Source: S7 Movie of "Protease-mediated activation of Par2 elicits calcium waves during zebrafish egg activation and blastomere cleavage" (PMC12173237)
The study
Zebrafish eggs activate on contact with water or medium, with or without sperm. The authors test whether serine proteases and Par2a, a cell-surface receptor that responds to proteases, have a role in egg activation and early cleavage, using inhibitors, CRISPR mutants and live calcium imaging.

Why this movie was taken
It compares calcium in a wild-type egg (left, WT) and an egg from a homozygous par2a mutant female (right). "Severe" is the paper's name for one of two classes of mutant clutch, sorted by how the eggs look; the other is "mild". Both eggs carry the maternally deposited calcium sensor GCaMP6s, from Tg(actb2:GCaMP6s), brighter when calcium rises. Intensity is pseudo-coloured: black and blue low, through green, yellow and red, to white high (colour bar 1250 to 4000). Eggs were activated in E2 medium. The printed clock runs from 0 to 745 s, 150 frames, so about 5 s apart. Scale bar 200 µm.

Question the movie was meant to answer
How does the calcium signal behave over space and time after activation in each egg, and do the two differ in intensity, extent or duration?

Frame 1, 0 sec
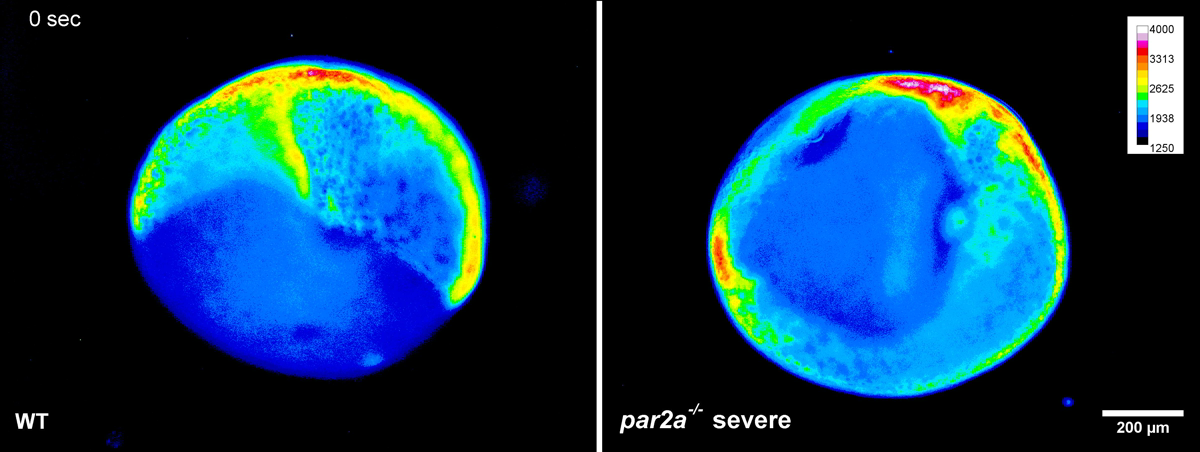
Each egg is a single large cell: a thin, calcium-sensitive cortex, rich in ER and packed with cortical granules, surrounds a yolk-filled interior. In zebrafish generally, contact with water triggers a calcium wave that usually starts near the animal pole, where the micropyle lies, and crosses the cortex in minutes as the ER releases calcium regeneratively. The rise drives granule exocytosis, which lifts the chorion, and helps restart the cell cycle and draw cytoplasm to the animal pole to form the blastodisc (PMC8446563, PMC11302925). Here GCaMP6s tests whether that response changes in an egg that developed without maternal Par2a.

Both eggs already appear to be activating, so clock zero is probably not the moment of water contact. In the wild-type egg, a high-calcium band lines the upper rim and ends abruptly on each flank. The upper face is moderately raised apart from one sharply bounded granular patch, and the far side stays low, as expected for a wave partway across. The mutant egg is raised around almost its whole rim, unevenly and with peaks slightly above wild type, around a lower central area. Its mean signal and clearly raised area are close to wild type's, so mutant cortex can mount a strong rise; the different layout may reflect timing or orientation. The dark round spots are probably cortical granules or yolk globules that exclude the sensor, so low signal over the interior need not mean low calcium.

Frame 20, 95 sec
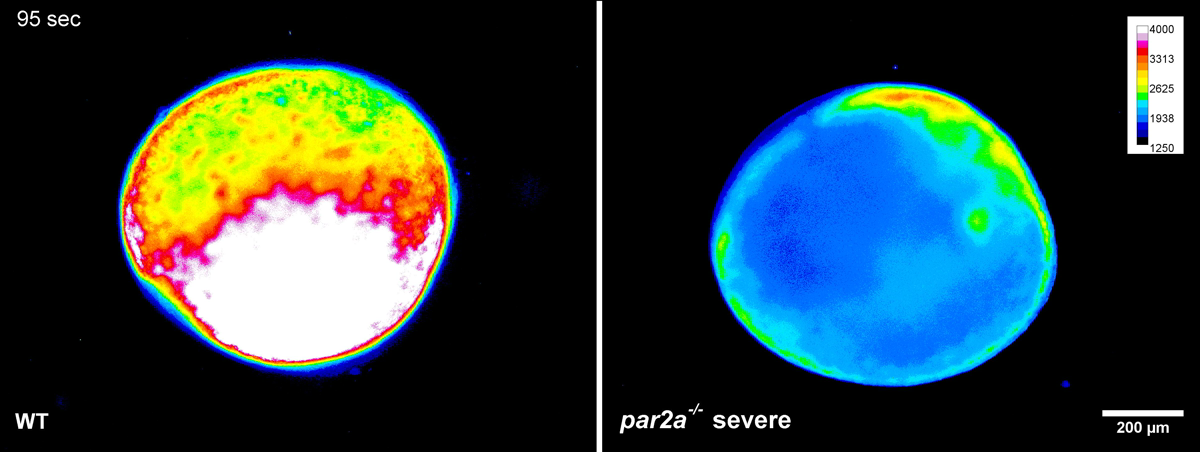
The wild-type egg turns a partial calcium rise into one that covers nearly the whole visible surface, while the mutant's rise stays mostly at the rim and fades. In wild type, the band's edge does not simply advance: separate foci ignite ahead of it in the quiet region within the first 5 to 10 s, and by 30 s they have merged into a zone that reaches the top of the scale. Its front then crosses toward the opposite flank at roughly 5 to 6 µm/s in projection, leaving only a sliver of low cortex at 95 s. This fits regenerative ER release, with calcium from each active patch probably triggering its neighbours. The upper half rises more moderately, its granular patch last, and its dark spots become less distinct, perhaps through granule exocytosis, though brighter surroundings could also mask them. The egg's outline shrinks by about 6% in area even as its signal rises, so the cell is probably contracting or rounding up.

The mutant's rim patches intensify and link along one arc by about 30 s, and a round interior focus brightens with them in the first 15 s. The centre and lower half gain only a little, and the rim declines from about 50 s. Release can therefore start, but its spread or maintenance appears to fail, although orientation and earlier activation remain possible confounders. The mutant's granules blur abruptly at 30 s through a focus change, so their loss is not evidence of exocytosis.

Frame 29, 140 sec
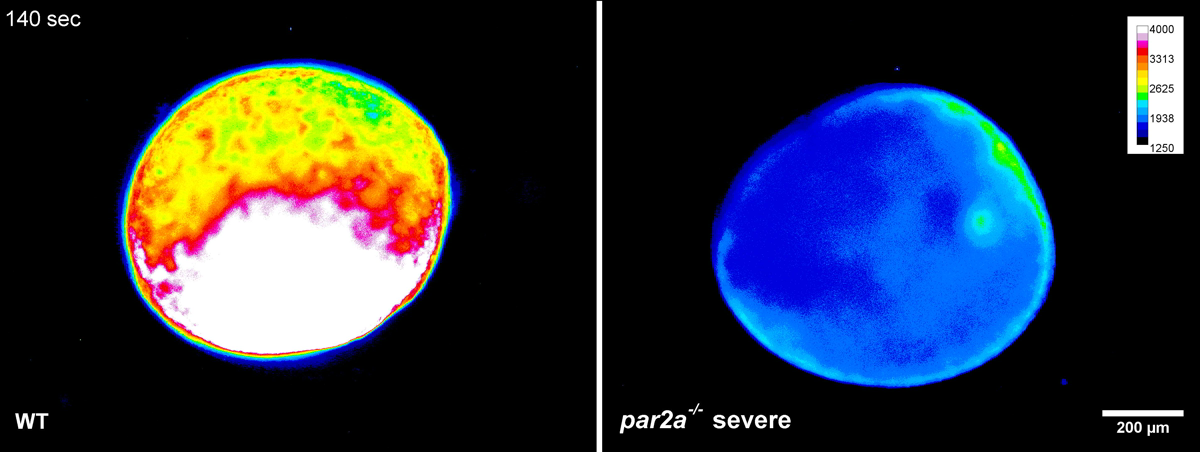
The wild-type egg now holds its calcium high while the mutant egg clears its own. In wild type, the front closes over the last low margin by about 105 s. The saturated zone's boundary with the other half then barely moves, so it no longer behaves like a wavefront. It may mark a regional difference in ER release or in cytoplasm and sensor thickness, perhaps at the future blastodisc; saturation hides any change inside it. The other half rises slightly, so release is probably still balancing removal. The wild-type egg also keeps shrinking in outline, by about 3%, and changes shape: one lower flank rounds out as the opposite flank flattens and dents from about 125 s. Cortical actomyosin contraction could do this, as could uneven separation from the chorion.

In the mutant, pumps probably outpace release. Calcium falls first on the side away from the last active rim patch, which itself shrinks, while the round interior focus fades more slowly. The centre dims too, so it may have been modestly raised earlier, unless that was glow from the rim.

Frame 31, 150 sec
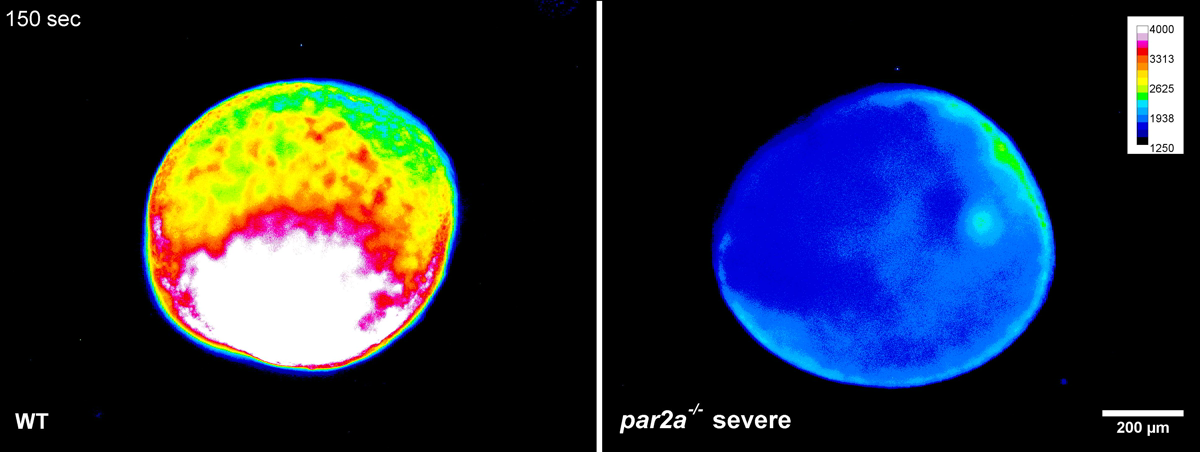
The wild-type egg is still holding calcium high across its surface, while the mutant egg keeps clearing its own. The wild-type signal dips everywhere at 145 s and mostly recovers by 150 s. The surrounding medium brightens during the dip, so this is more likely a focus or illumination change than a calcium oscillation. The saturated zone ends about a quarter smaller, a lower band appears along one upper flank, and the outline is about 8% smaller. All this arrives in one step as the egg shifts by roughly 50 µm, so I would not read it as removal yet. The shallow dent has gone from one lower flank and a new one lies on the opposite side. Cortical contraction could relocate it, but such a quick change alongside a shift in position suggests that the egg also moved or rolled, which weakens the earlier case for contraction alone.

In the mutant, the last rim patch and the interior focus dim a little further, with no new release sites, consistent with removal continuing to outpace release.

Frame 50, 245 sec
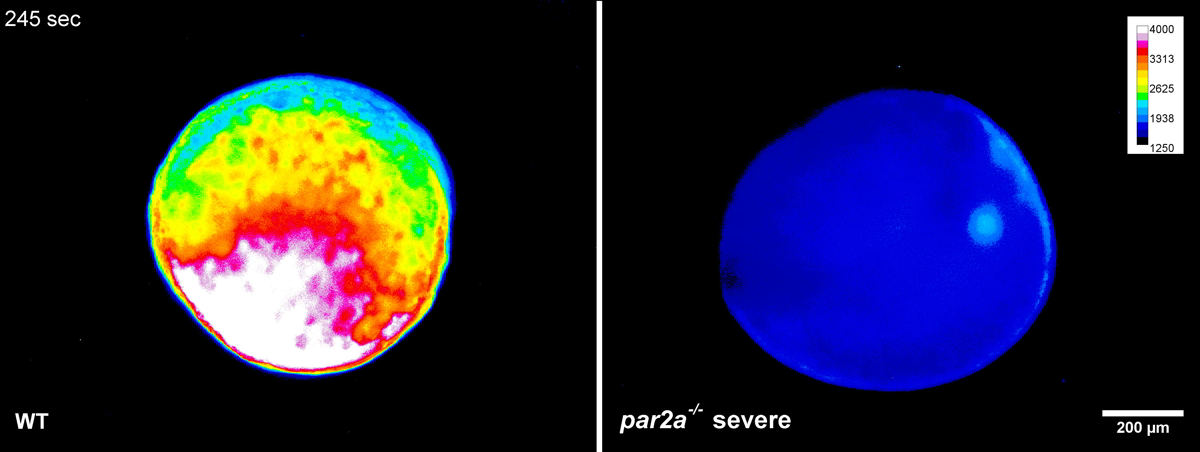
The wild-type egg begins to bring its calcium down, nearly four minutes into the movie, while most of the mutant egg falls toward the bottom of the display range. In wild type, the decline is regional. The low band along the upper margin widens steadily, and from about 180 s the saturated zone erodes from one flank and breaks into patches, leaving its core on the opposite side. Pumps probably now outpace ER release there. The upper half was already high at time zero, so its recovery may partly follow the order of activation. Bleaching should dim the egg more evenly, but moving cytoplasm could also redistribute the sensor.

The mutant loses most of its remaining central and lower-rim signal by about 200 s, then changes slowly, leaving a weak arc on the last active flank. Its round interior focus dims more slowly than its surroundings. It had brightened with the rim in the first 15 s, so steady autofluorescence alone cannot explain it; a thick, sensor-rich pocket of cytoplasm that shared the calcium rise, or slow local clearance, fits better.

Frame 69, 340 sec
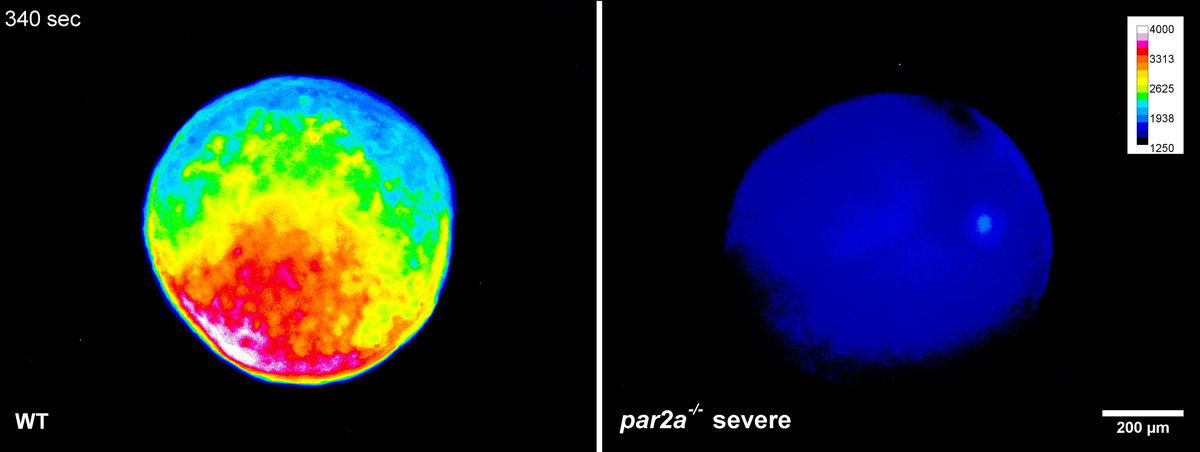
The wild-type egg is now lowering its calcium across the whole visible surface, about five minutes after the mutant's decline began. Its saturated zone breaks up by about 310 s and shrinks to a small patch on one lower flank by 340 s, while the low upper band widens. The gradient keeps its direction as levels fall, so pumps probably outpace ER release everywhere, with release lasting longest, or cytoplasm and sensor being thickest, at that flank.

The mutant egg loses its last cortical arc by about 310 s. Its lower margin then drops below the display floor, so its apparent shrinkage need not be a real change in size. The rim is now dimmer than the centre, reversing the early pattern; cortical calcium has probably returned near rest, leaving background from the deeper egg, though bleaching or sensor redistribution could contribute. The interior focus shrinks and dims too, as expected if calcium is clearing from a pocket of cytoplasm, although a focus change remains possible.

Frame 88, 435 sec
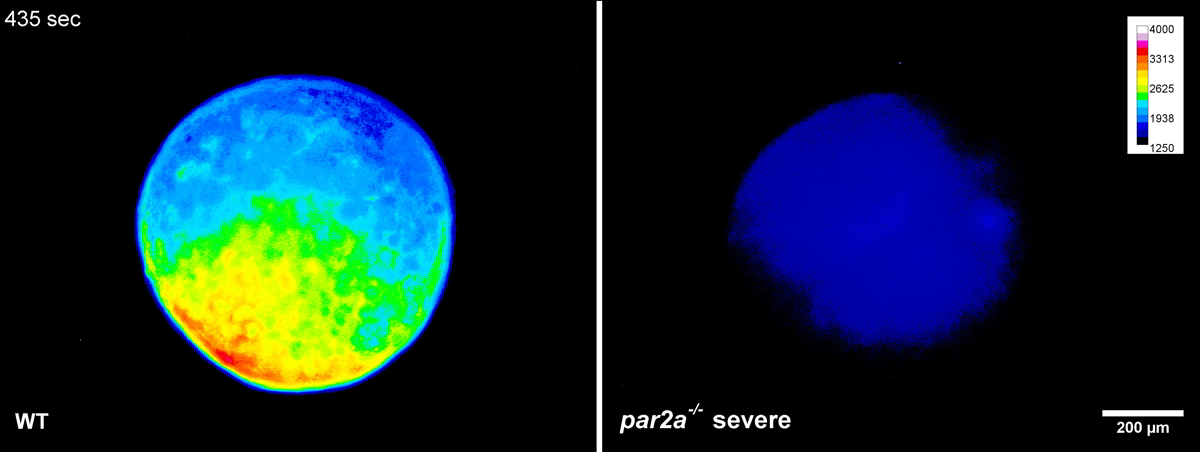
The wild-type egg continues a slow, surface-wide recovery, while the mutant egg has little calcium signal left to lose. In wild type, the last saturated cortex on the lower flank disappears between about 390 and 405 s, and the opposite half sinks into the low range, with one upper flank lowest by 435 s. The gradient keeps its direction, so removal probably exceeds residual ER release everywhere, although thicker cytoplasm at the brighter flank could also maintain the difference. Even now that flank is far above anything in the mutant, which supports a difference in duration. The wild-type outline also becomes slightly wider and rounder as its signal falls, perhaps as cortical tension relaxes.

In the mutant, the right flank drops below the display floor, again without showing real shrinkage. Its interior focus loses most of its contrast by 370 s, then persists as a faint, diffuse spot; a small calcium pocket could be clearing or moving out of focus.

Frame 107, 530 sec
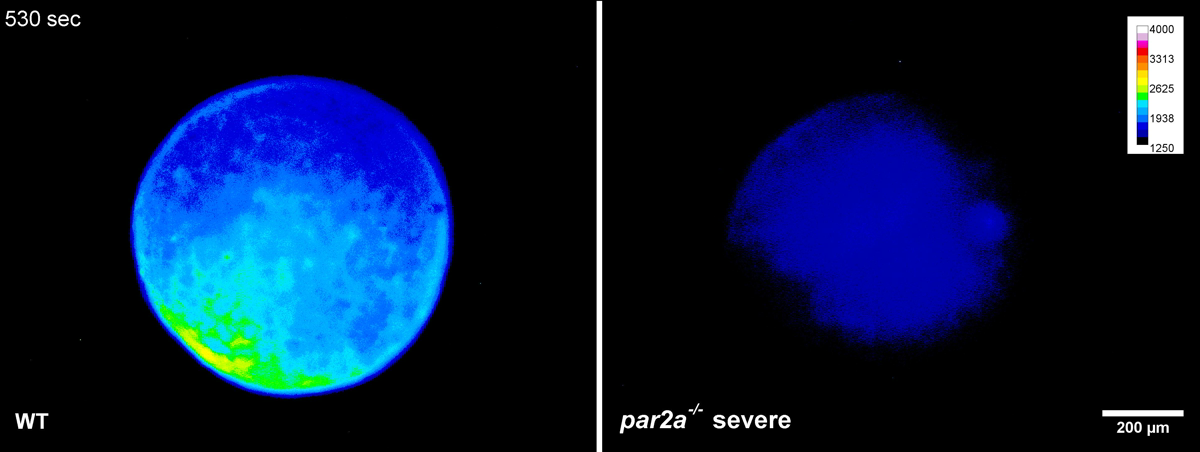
The wild-type egg clears calcium from most of its surface, leaving the highest signal in a narrow crescent on the lower flank that has been brightest throughout recovery. The last near-red patch there is gone by about 500 s, and the intermediate zone breaks into islands that shrink toward this margin without any renewed rise. The brightest regions fall furthest, flattening the gradient, as expected if pumps and ER reuptake remove calcium faster where more remains, although bleaching would also do this. The crescent may hold residual release or thicker cytoplasm. The egg also widens slightly and its flattened flank rounds out, still consistent with cortical relaxation.

The upper wild-type cortex now approaches the mutant's dim level, so the gap between the eggs is narrowing as wild type recovers. The mutant shows no second calcium rise, only slight further dimming near its margins. Its round interior focus now looks like a body at the flank because the cortex around it has dropped below the display floor; its own signal keeps falling slowly, so this is not new release.

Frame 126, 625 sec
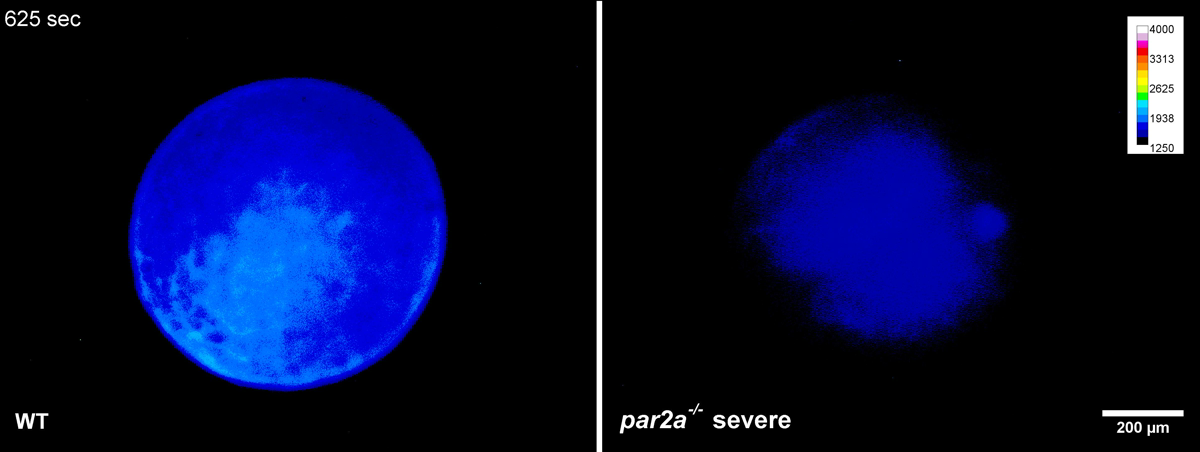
The wild-type egg clears its last strong calcium signal, bringing most of its cortex close to the mutant's level about ten minutes into the movie. The crescent on the lower flank shrinks to a speck by 580 s and is gone by 595 s, leaving a modestly raised central and lower region that recedes from its edges. Because the crescent falls from well above the centre to about its level, a fixed excess of cytoplasm or sensor cannot explain it well. Prolonged local ER release that has now ended fits better, although cytoplasm could also have moved away. Dark round spots emerge on that flank as the signal falls, probably sensor-excluding granules or yolk globules, so some may have survived the calcium rise. The egg no longer widens, so cortical relaxation gains no further support.

The mutant fades slightly at its upper margin and shows no late calcium rise. Its round interior focus settles at a faint, steady level just above the cortex around it, so what remains is probably baseline signal from a thicker or sensor-rich pocket of cytoplasm, with some autofluorescence possible.

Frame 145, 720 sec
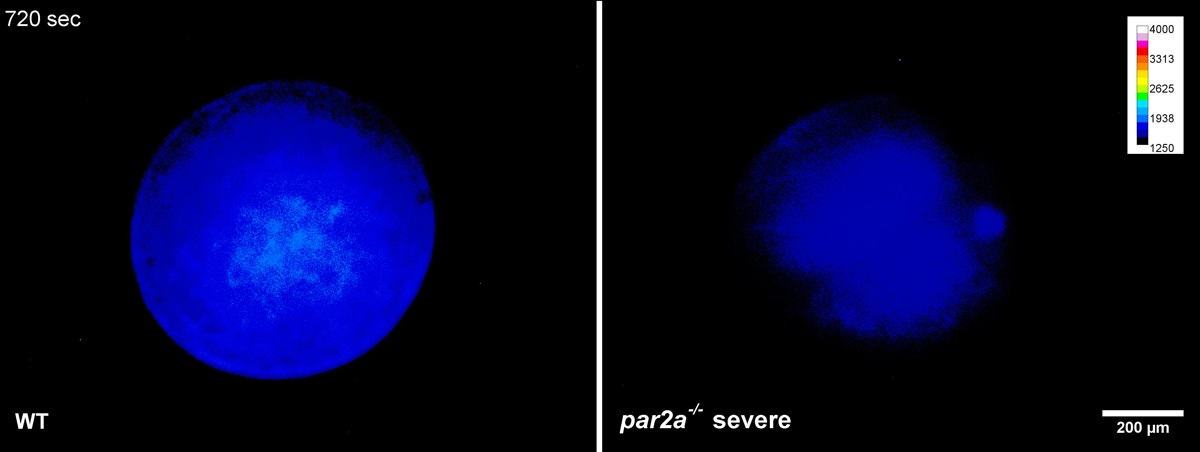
The wild-type egg finishes clearing the flank where its calcium rise lasted longest, and its decline then stops. The raised lower region recedes from that flank and is nearly gone by 690 s, leaving a patchy central area that holds steady to about 710 s and starts to brighten faintly by 720 s, while the upper margin begins dropping below the display floor from about 655 s. The remaining signal is centred rather than tilted toward one flank, as in the recovered mutant, so much of it is probably baseline sensor fluorescence through the deepest part of the egg; the faint upturn is too small to assign yet. The dark spots lose contrast as their surroundings fall, so their fading is not evidence of exocytosis. The wild-type outline also narrows by about 5%, reversing its earlier widening; the egg could be contracting or lengthening along the viewing axis, though fading rim glow may contribute.

The mutant stays nearly steady, with slight loss at its edges and no late rise. Wild type remains somewhat brighter at its centre, which could reflect unequal sensor loading as well as residual calcium.

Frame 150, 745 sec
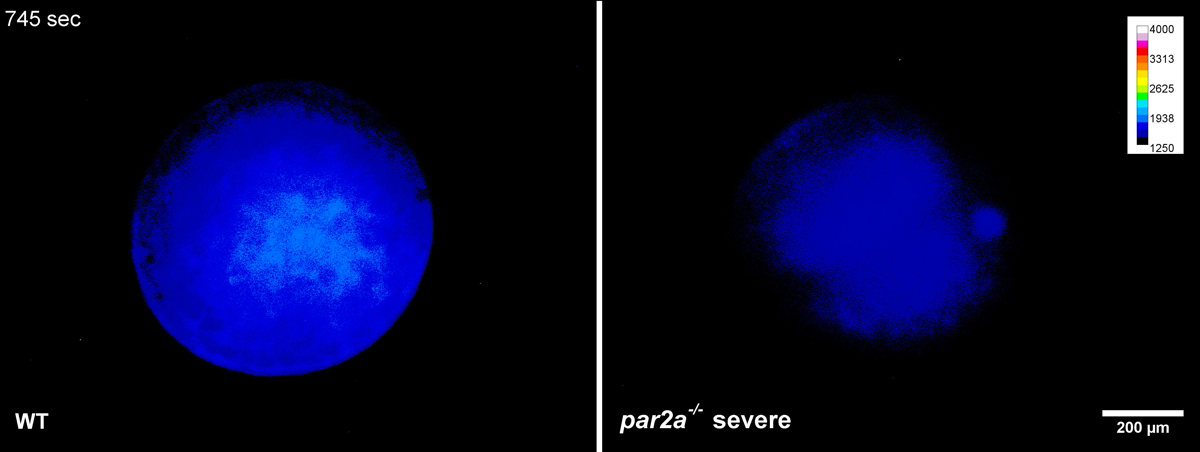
The wild-type egg ends with a small, steady brightening at its centre while its edges keep dimming. Between 720 and 745 s the brighter central patch nearly doubles in area and spreads toward one flank, as the upper and side margins fall further below the display floor. Bleaching or uniform calcium removal cannot raise the centre, and the fine pattern there barely moves, so rolling is also unlikely. A weak local calcium rise is possible. Cytoplasm and sensor may instead be gathering there, as in blastodisc formation if the animal pole faces the viewer, but in other work segregation is described mainly from 20 minutes (PMC11302925), so this would be early. Focus drift could also explain it.

The mutant shows no matching gain and stays near the display floor. Across the movie, its rise was mostly confined to the rim and faded within minutes, whereas wild type reached a surface-wide, longer-lasting signal with about twice the mutant's peak average on the display scale. One egg per genotype, uncertain activation times and differing orientation limit how far Par2a loss can explain this.

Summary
An activating zebrafish egg is one large cell whose cortical ER releases calcium regeneratively, while pumps and ER reuptake remove it. In other work, this rise drives cortical granule exocytosis and helps restart the cell cycle, and Par2 is placed upstream of IP3-driven ER release (PMC12176225).

Both eggs were already responding at time zero. The wild-type egg had a raised band around its upper rim and a moderately raised upper face. New foci lit ahead of the band within 5 to 10 s and merged into a saturated zone by 30 s. The front then crossed at roughly 5 to 6 µm/s in projection, and the rise covered the visible surface by about 105 s. Calcium stayed high to about 150 s, then fell first in the upper region. The last saturated cortex disappeared by about 405 s and the last bright crescent by 595 s, probably as removal overtook prolonged local release. The outline shrank while calcium rose and widened again as it fell, possibly through cortical contraction and relaxation, although a shift of the egg at 145 to 150 s caused part of this.

The mutant egg began with strong, uneven rim patches that linked along one arc by 30 s but recruited the centre and lower half only weakly. They declined from about 50 s, the last cortical arc was gone by about 310 s, and no second rise followed.

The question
The movie answers partly. These two eggs clearly differ in the extent and duration of the recorded rise. Wild type carried high calcium across its visible surface (105 to 150 s) and was still high at 340 s, when the mutant was near the display floor. The mutant's rise was mainly at the rim (0 to 50 s) and had mostly faded by 150 s.

Intensity differs too, but less simply: at time zero the mutant's rim peaks slightly exceeded wild type's and soon saturated. The wild-type surface average later peaked at about 3,200 on the display scale against about 2,300 in the mutant, an underestimate because saturation hides the wild-type maximum. One egg per genotype, unknown activation times, differing orientation and possibly unequal sensor levels prevent attributing the difference to Par2a loss from this movie alone.

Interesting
1. Wild-type cortex ignited at separate foci ahead of the band within the first 5 to 10 s. Release may start at several sites rather than only at one advancing front, though a wave arriving from the hidden side could look the same. Moderate confidence; faster imaging from several sides, with local IP3 uncaging, would test it.

2. The lower wild-type flank held calcium longest, its crescent lasting until about 580 s. Since it fell to the level of the centre, prolonged local release is more likely than fixed sensor thickness. Moderate confidence; a ratiometric calcium sensor with marked animal and vegetal poles, and blocking ER reuptake, would separate release, removal and geometry.

3. The wild-type centre brightened slightly from about 715 s to the end at 745 s while its edges dimmed. A weak local calcium rise may be starting, or cytoplasm may be gathering early into a blastodisc. Low confidence, because focus drift is possible; longer side-view imaging with a calcium-insensitive cytoplasmic marker, with and without actin inhibition, would distinguish these.

